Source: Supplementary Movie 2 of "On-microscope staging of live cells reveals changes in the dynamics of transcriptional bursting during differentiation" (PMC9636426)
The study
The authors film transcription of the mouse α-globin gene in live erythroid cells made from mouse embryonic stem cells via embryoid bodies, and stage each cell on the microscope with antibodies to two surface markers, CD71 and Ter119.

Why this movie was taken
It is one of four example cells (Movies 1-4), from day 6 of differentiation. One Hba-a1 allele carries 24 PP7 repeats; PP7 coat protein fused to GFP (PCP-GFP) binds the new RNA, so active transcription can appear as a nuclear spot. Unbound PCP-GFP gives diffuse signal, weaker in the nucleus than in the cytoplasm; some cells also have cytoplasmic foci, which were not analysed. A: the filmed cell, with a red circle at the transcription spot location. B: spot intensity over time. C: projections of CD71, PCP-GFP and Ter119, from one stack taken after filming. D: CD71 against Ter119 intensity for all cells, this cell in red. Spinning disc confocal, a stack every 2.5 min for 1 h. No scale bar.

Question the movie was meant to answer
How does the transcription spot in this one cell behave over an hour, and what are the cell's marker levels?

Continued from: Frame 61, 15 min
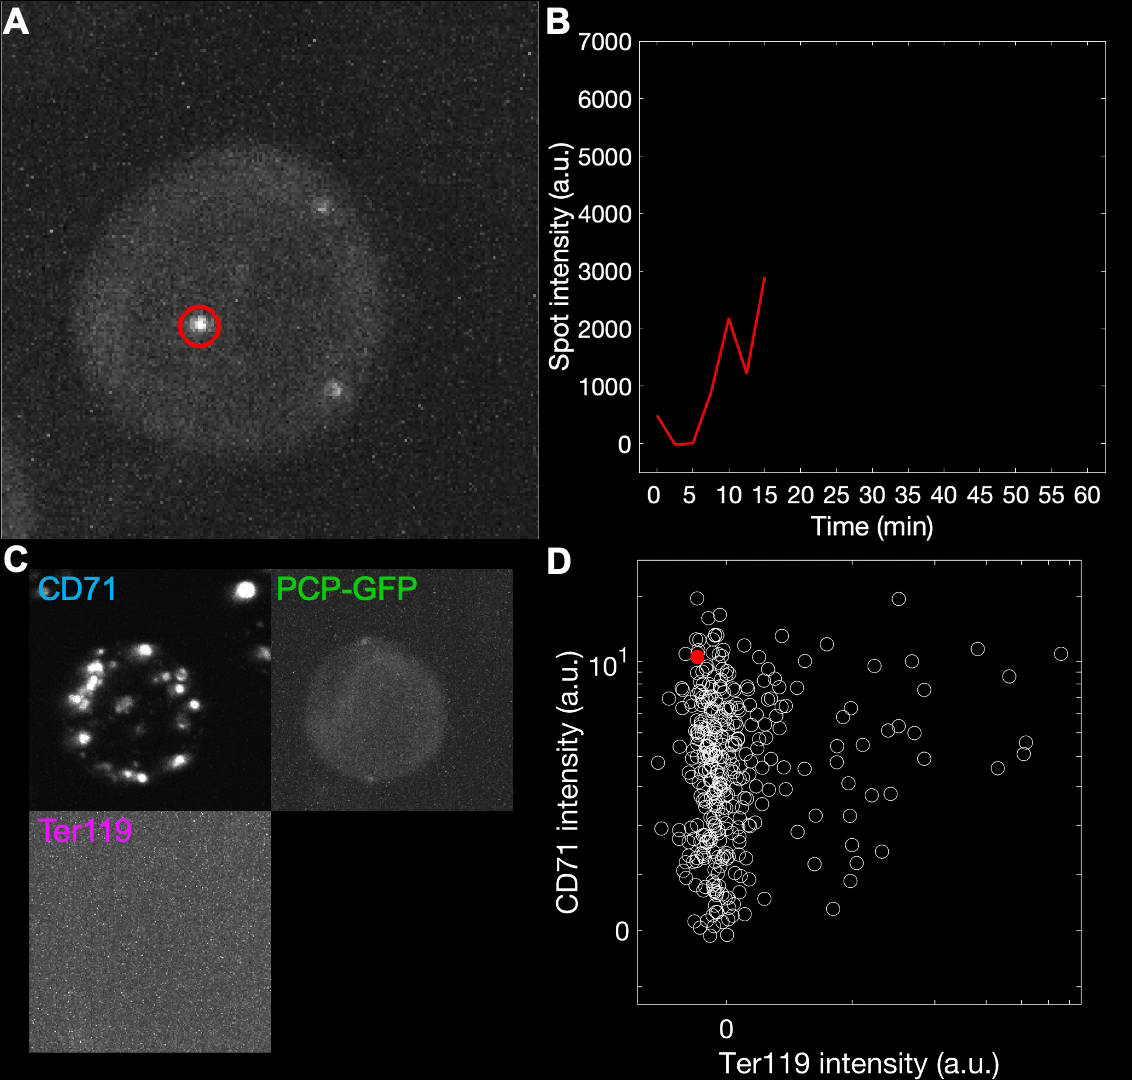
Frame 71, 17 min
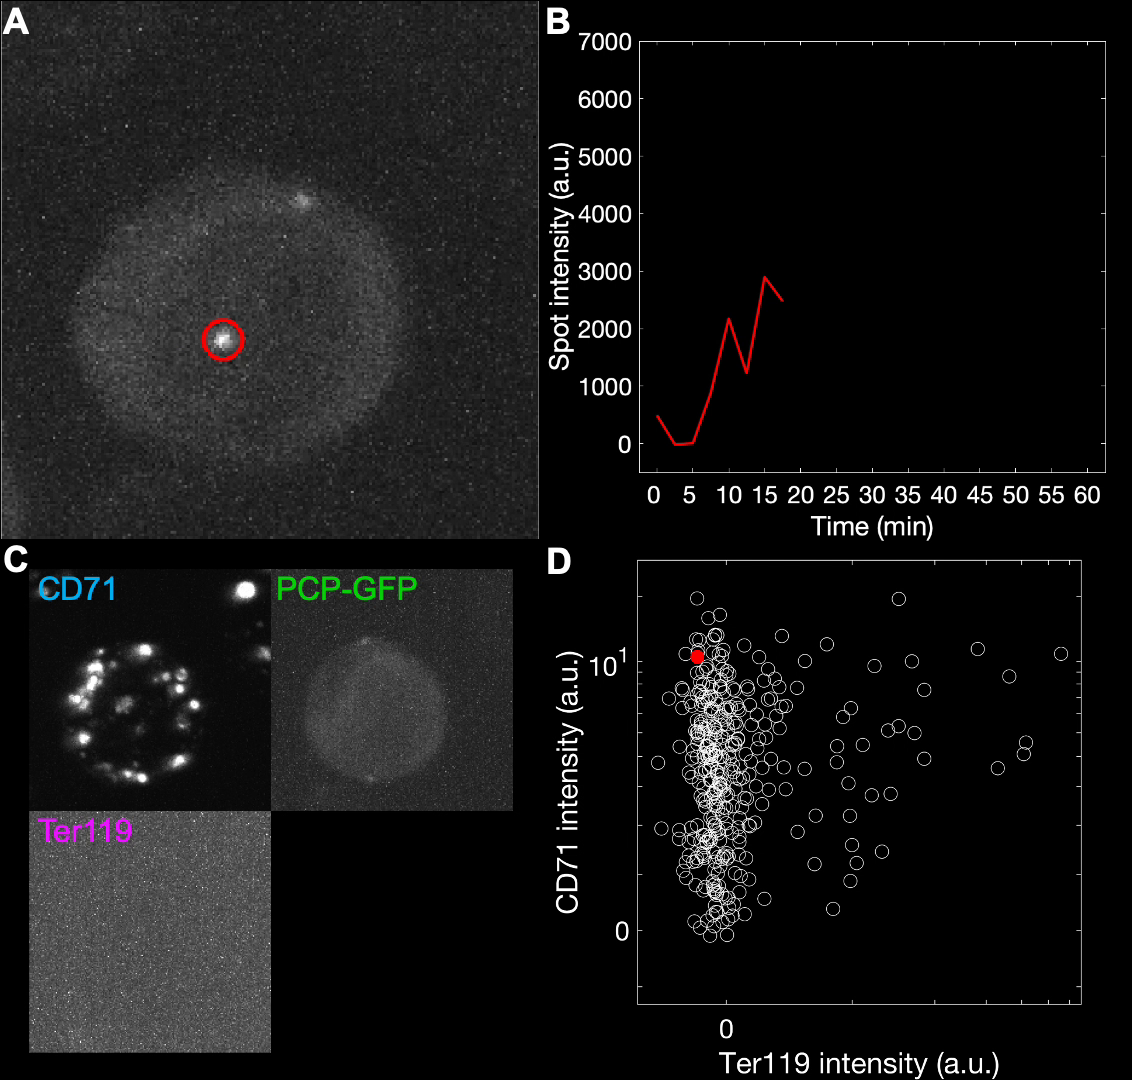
The allele is still transcribing, with loading and release of RNA probably close to balance: the trace slips only from about 2900 to 2500, and the PCP-GFP spot remains the brightest structure in the cell. This loss of roughly 15% is much smaller than the drop at 12 min and could be measurement noise, so it does not show that the burst is ending. If transcripts leave this short gene within a few minutes, holding this much nascent RNA requires continued initiation. Slow release of finished RNA could also sustain the signal.

The spot looks slightly broader and less regular, perhaps because the locus moved during the stack or its RNA is more spread out. It has shifted a little more than the cell body, so modest nuclear rotation or local chromatin motion may add to whole-cell movement.

Only one peripheral focus remains visible, in the cytoplasmic rim; the other has dispersed, merged or faded. The gene spot's persistence while these foci come and go further supports its separate identity.

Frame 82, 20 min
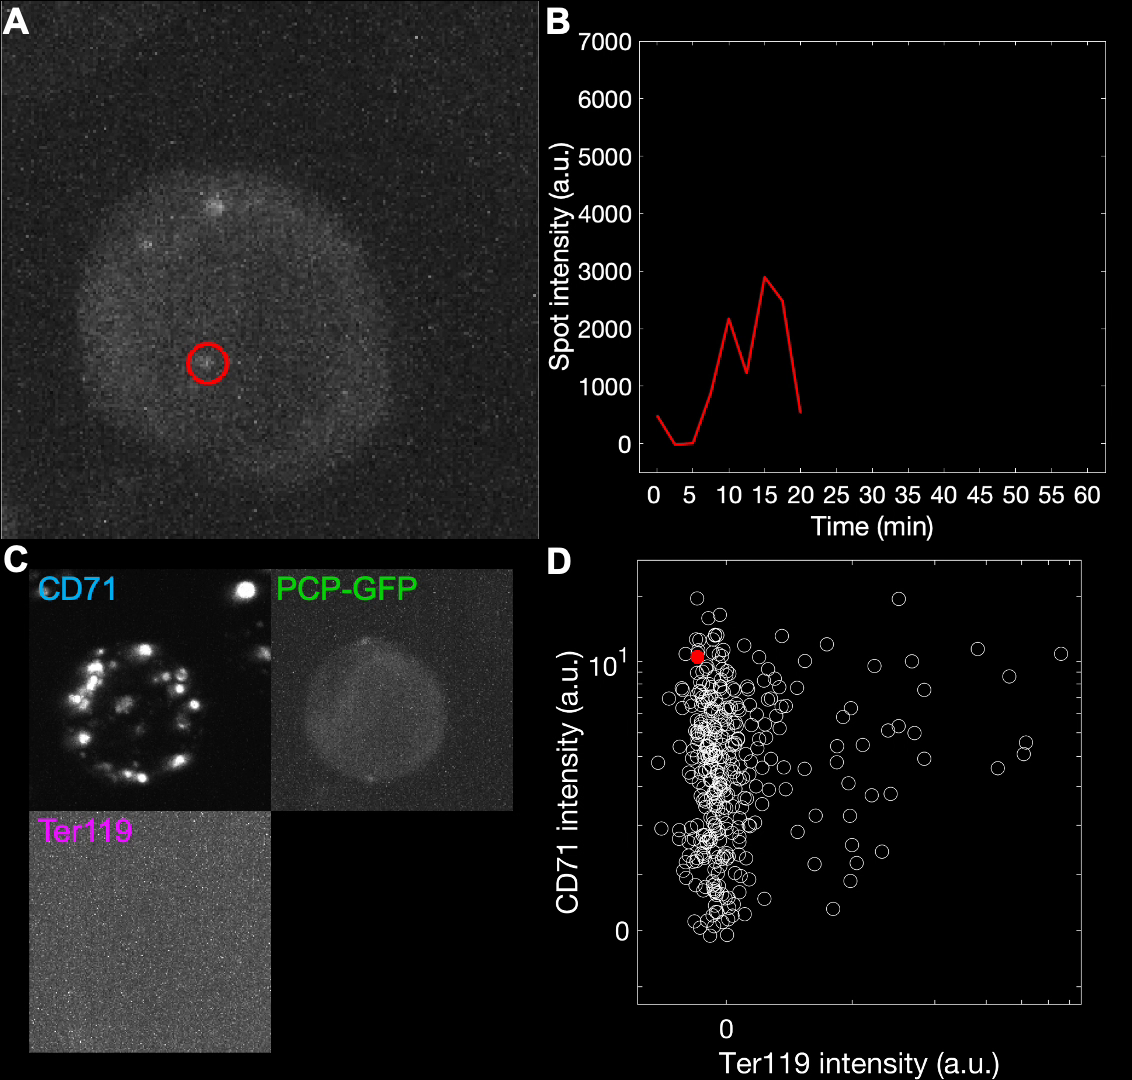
The allele has largely stopped loading polymerases, and its finished RNAs have left. The trace drops from about 2500 to about 550, the largest fall so far, and only a faint PCP-GFP speck remains at the gene's place in the nucleus. Bleaching is an unlikely cause, because the diffuse PCP-GFP is little changed and a cytoplasmic focus now outshines the gene.

Nearly 80% of the signal cleared in one step, so a typical transcript here probably stays at the gene for under about two minutes. That weakens the earlier idea that slow release kept the spot bright at 17 min; continued initiation is the better explanation, with loading falling off soon after that stack. The residue could be the last unreleased RNAs or weak ongoing firing, and the deeper dip at 12 min warns that the allele may rebound.

Two foci now lie in the rim, but their positions cannot be matched confidently to earlier ones.

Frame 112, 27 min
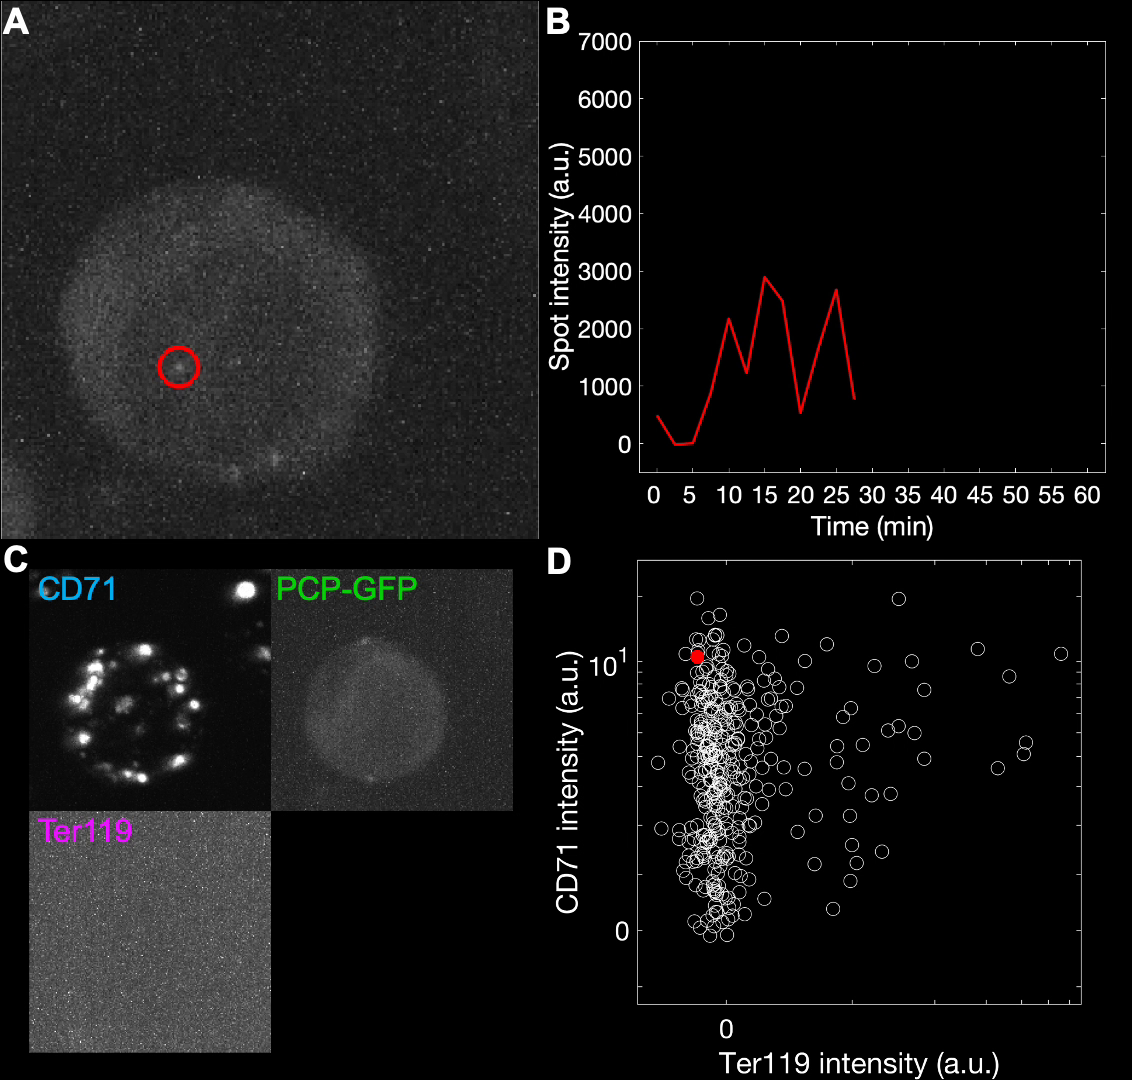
The allele fired again and has now mostly emptied. Its trace rebounded from about 550 to 1650 and then nearly 2700 at 25 min, close to the earlier peak, before falling to about 800. The PCP-GFP spot brightened and dimmed at much the same place in the nucleus, so the same locus probably reloaded. The 20 min low was therefore a brief lull, not the end of the active period.

If transcripts stay for only a couple of minutes, the two-step climb suggests that initiation was still increasing between stacks, and the roughly 70% one-step loss that loading then dropped sharply while finished RNAs left. Diffuse PCP-GFP changed little, arguing against bleaching. Neither low reached the zero seen at 2–5 min, so weak initiation may continue between pulses, though a few unreleased RNAs would look the same.

The peripheral foci now lie on the opposite side of the cell while the gene barely moved, so they are probably different cytoplasmic foci or were carried round outside the nucleus.

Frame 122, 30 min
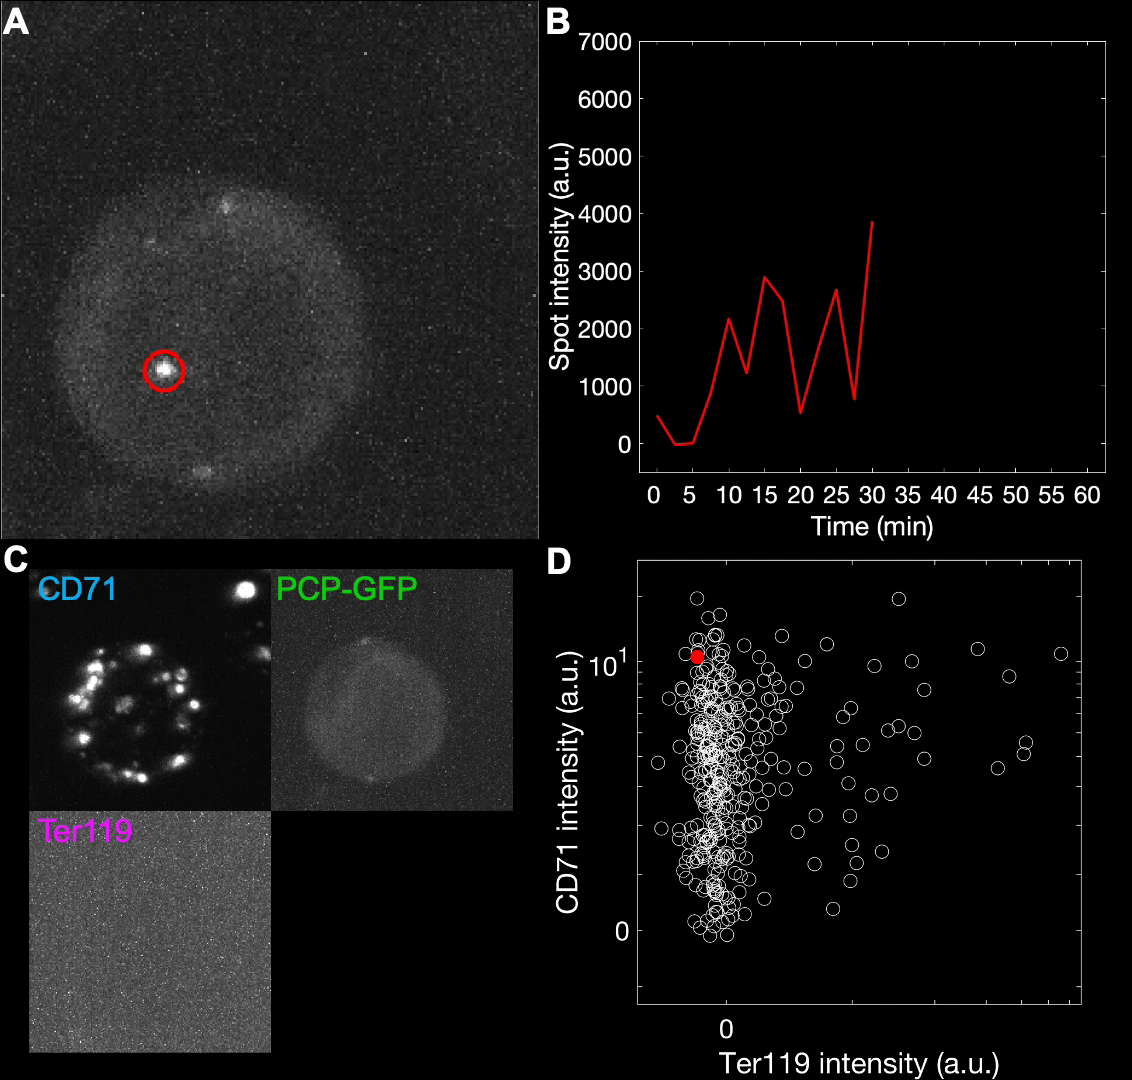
The allele has fired again, more strongly than at any earlier point. Its trace climbs from about 800 to nearly 3900 in one 2.5 min step, the largest rise so far, and the PCP-GFP spot is now compact and by far the brightest structure in the cell. Diffuse PCP-GFP has not risen, so the gain reflects more nascent RNA at the gene, not more reporter. If transcripts stay for only about two minutes, most of this RNA was started since the last stack, probably by a tightly spaced convoy of polymerases.

Such rapid refilling suggests that the promoter stayed primed through the 27 min low, perhaps with enhancer support and bound factors retained, though neither is visible here. Stacks are spaced about as widely as a transcript's stay, so the true peak may be missed.

The spot moved with the cell body, consistent with the same locus. Weaker foci now lie at opposite sides of the rim, probably in the cytoplasm.

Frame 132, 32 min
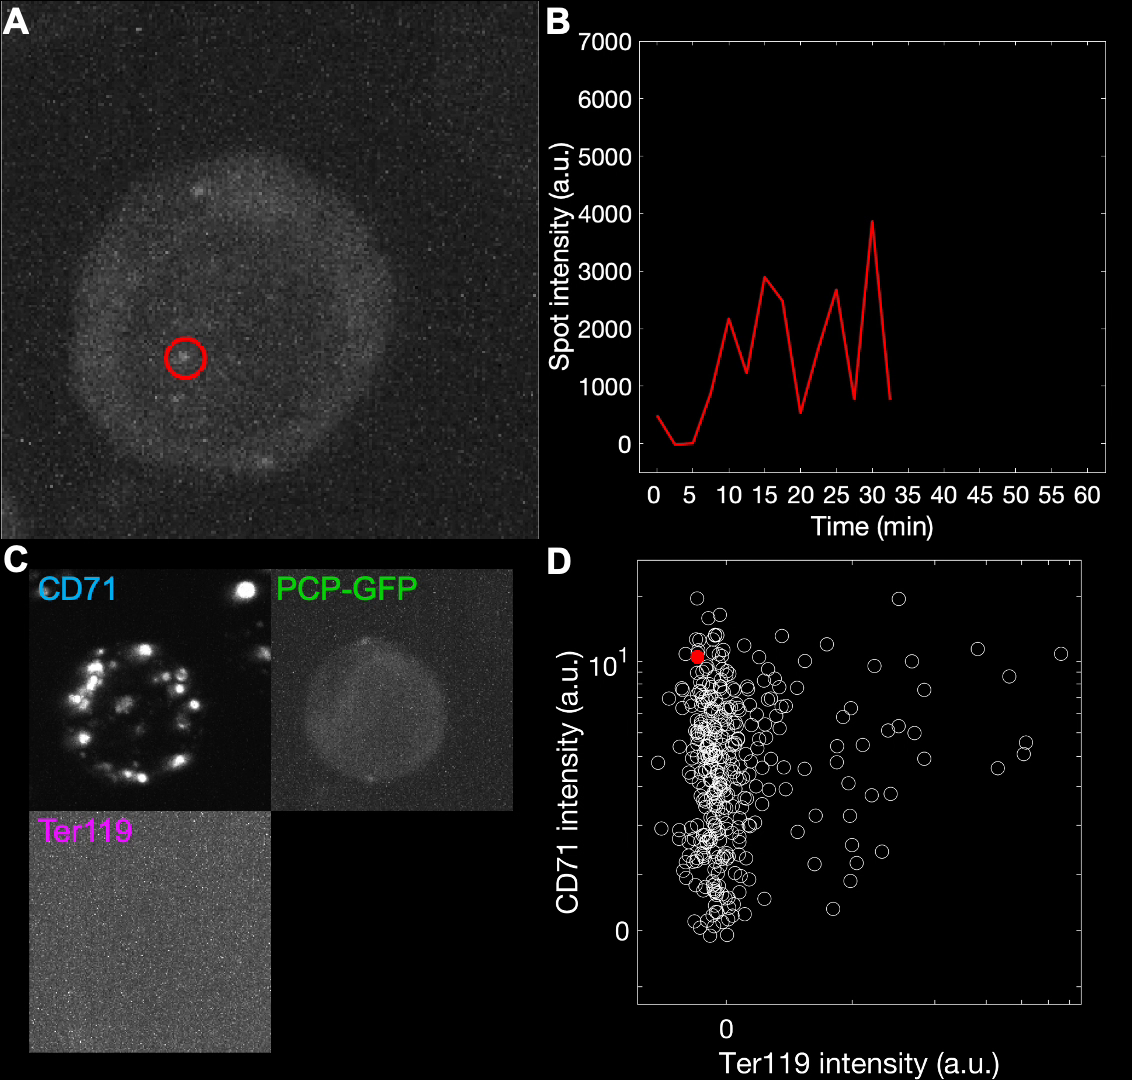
The allele has emptied again just one stack after its strongest firing. Its trace falls from about 3900 to about 770, and only a faint PCP-GFP speck remains at the gene's place in the nucleus. This 80% loss is proportionally like the 20 min drop but starts from a higher peak, so even a heavily loaded gene seems to clear within a few minutes. The brief spike supports the convoy idea: polymerases probably loaded close together, then initiation fell sharply while their finished RNAs left. Diffuse PCP-GFP is little changed, which argues against bleaching.

The last three lows all sit near 550–800, above the silence at 2–5 min, and each leaves a spot well clear of the nuclear haze, so background does not explain them. Weak initiation between pulses is one explanation. Lingering transcripts are another: in a β-globin reporter, RNAs stayed on average about 116 s after reaching the 3' end (PMC4210818), which would leave roughly a quarter of a peak after 2.5 min with no new loading at all.

The cell has shifted and become slightly oval, and the gene spot moved with it. A fainter speck beside the gene also rises above the usual nuclear haze and could be a released RNA; one stack cannot tell. The two rim foci persist.

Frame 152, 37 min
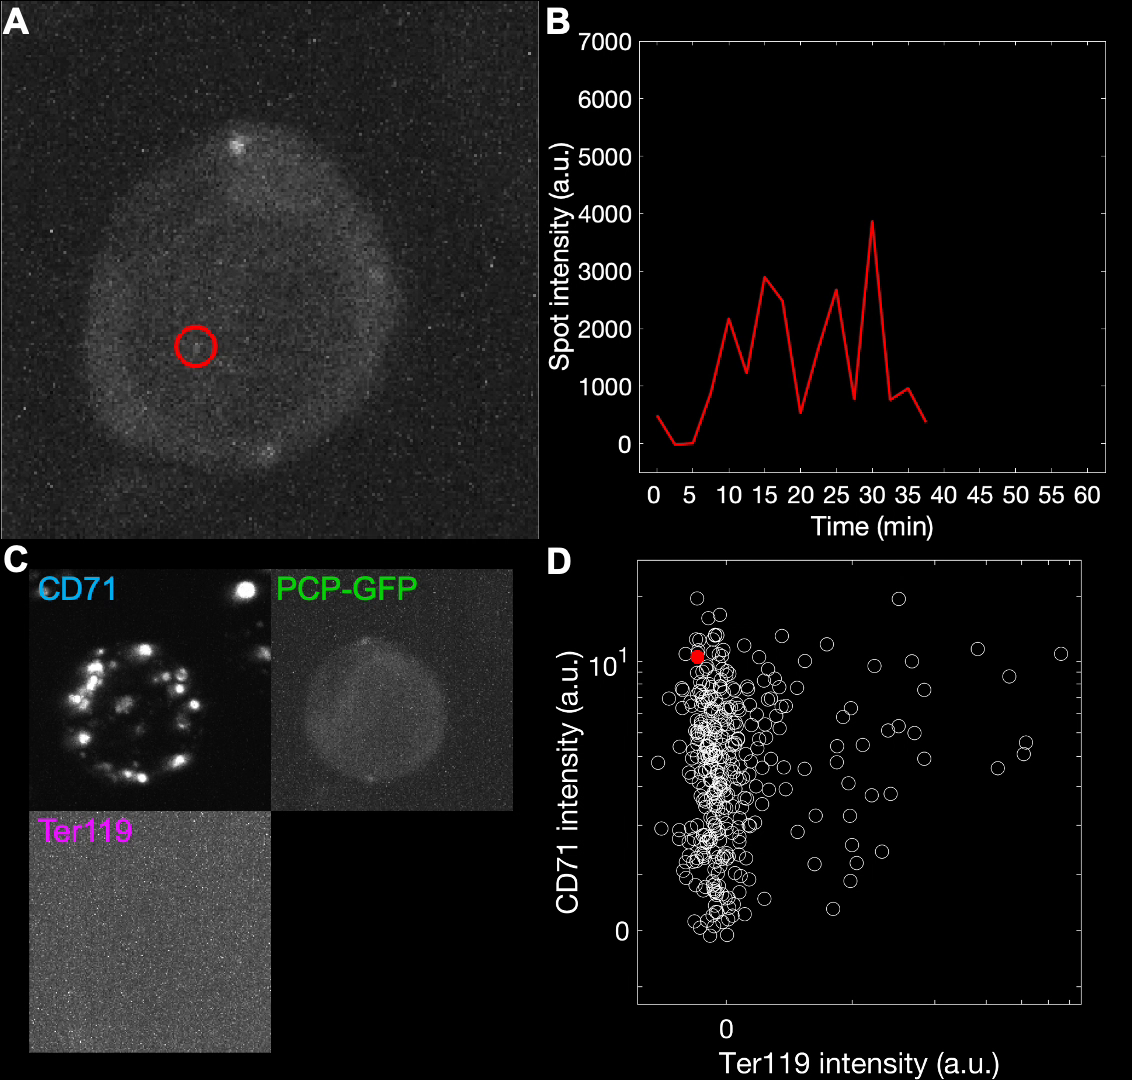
The allele has failed to rebound and is running low on nascent RNA. Its trace edges up from about 770 to 950 at 35 min, too small a rise to call a pulse, then falls to about 400, leaving at most a faint speck at the gene's place in the nucleus. The earlier dips each refilled by the next stack, whereas this one has lasted three readings, so the promoter has probably entered a longer pause with only sparse initiation. The modest 35 min signal, if transcripts stay about two minutes, hints that a few polymerases were still loading then.

The new value lies below the 550–800 range of earlier lows, which weakens the idea of a steady floor of activity between pulses. Diffuse PCP-GFP persists and a focus at the cell edge, probably cytoplasmic, is now the brightest structure, so lost reporter is an unlikely cause.

The cell has lengthened into an egg shape, while the speck beside the gene at 32 min is gone.

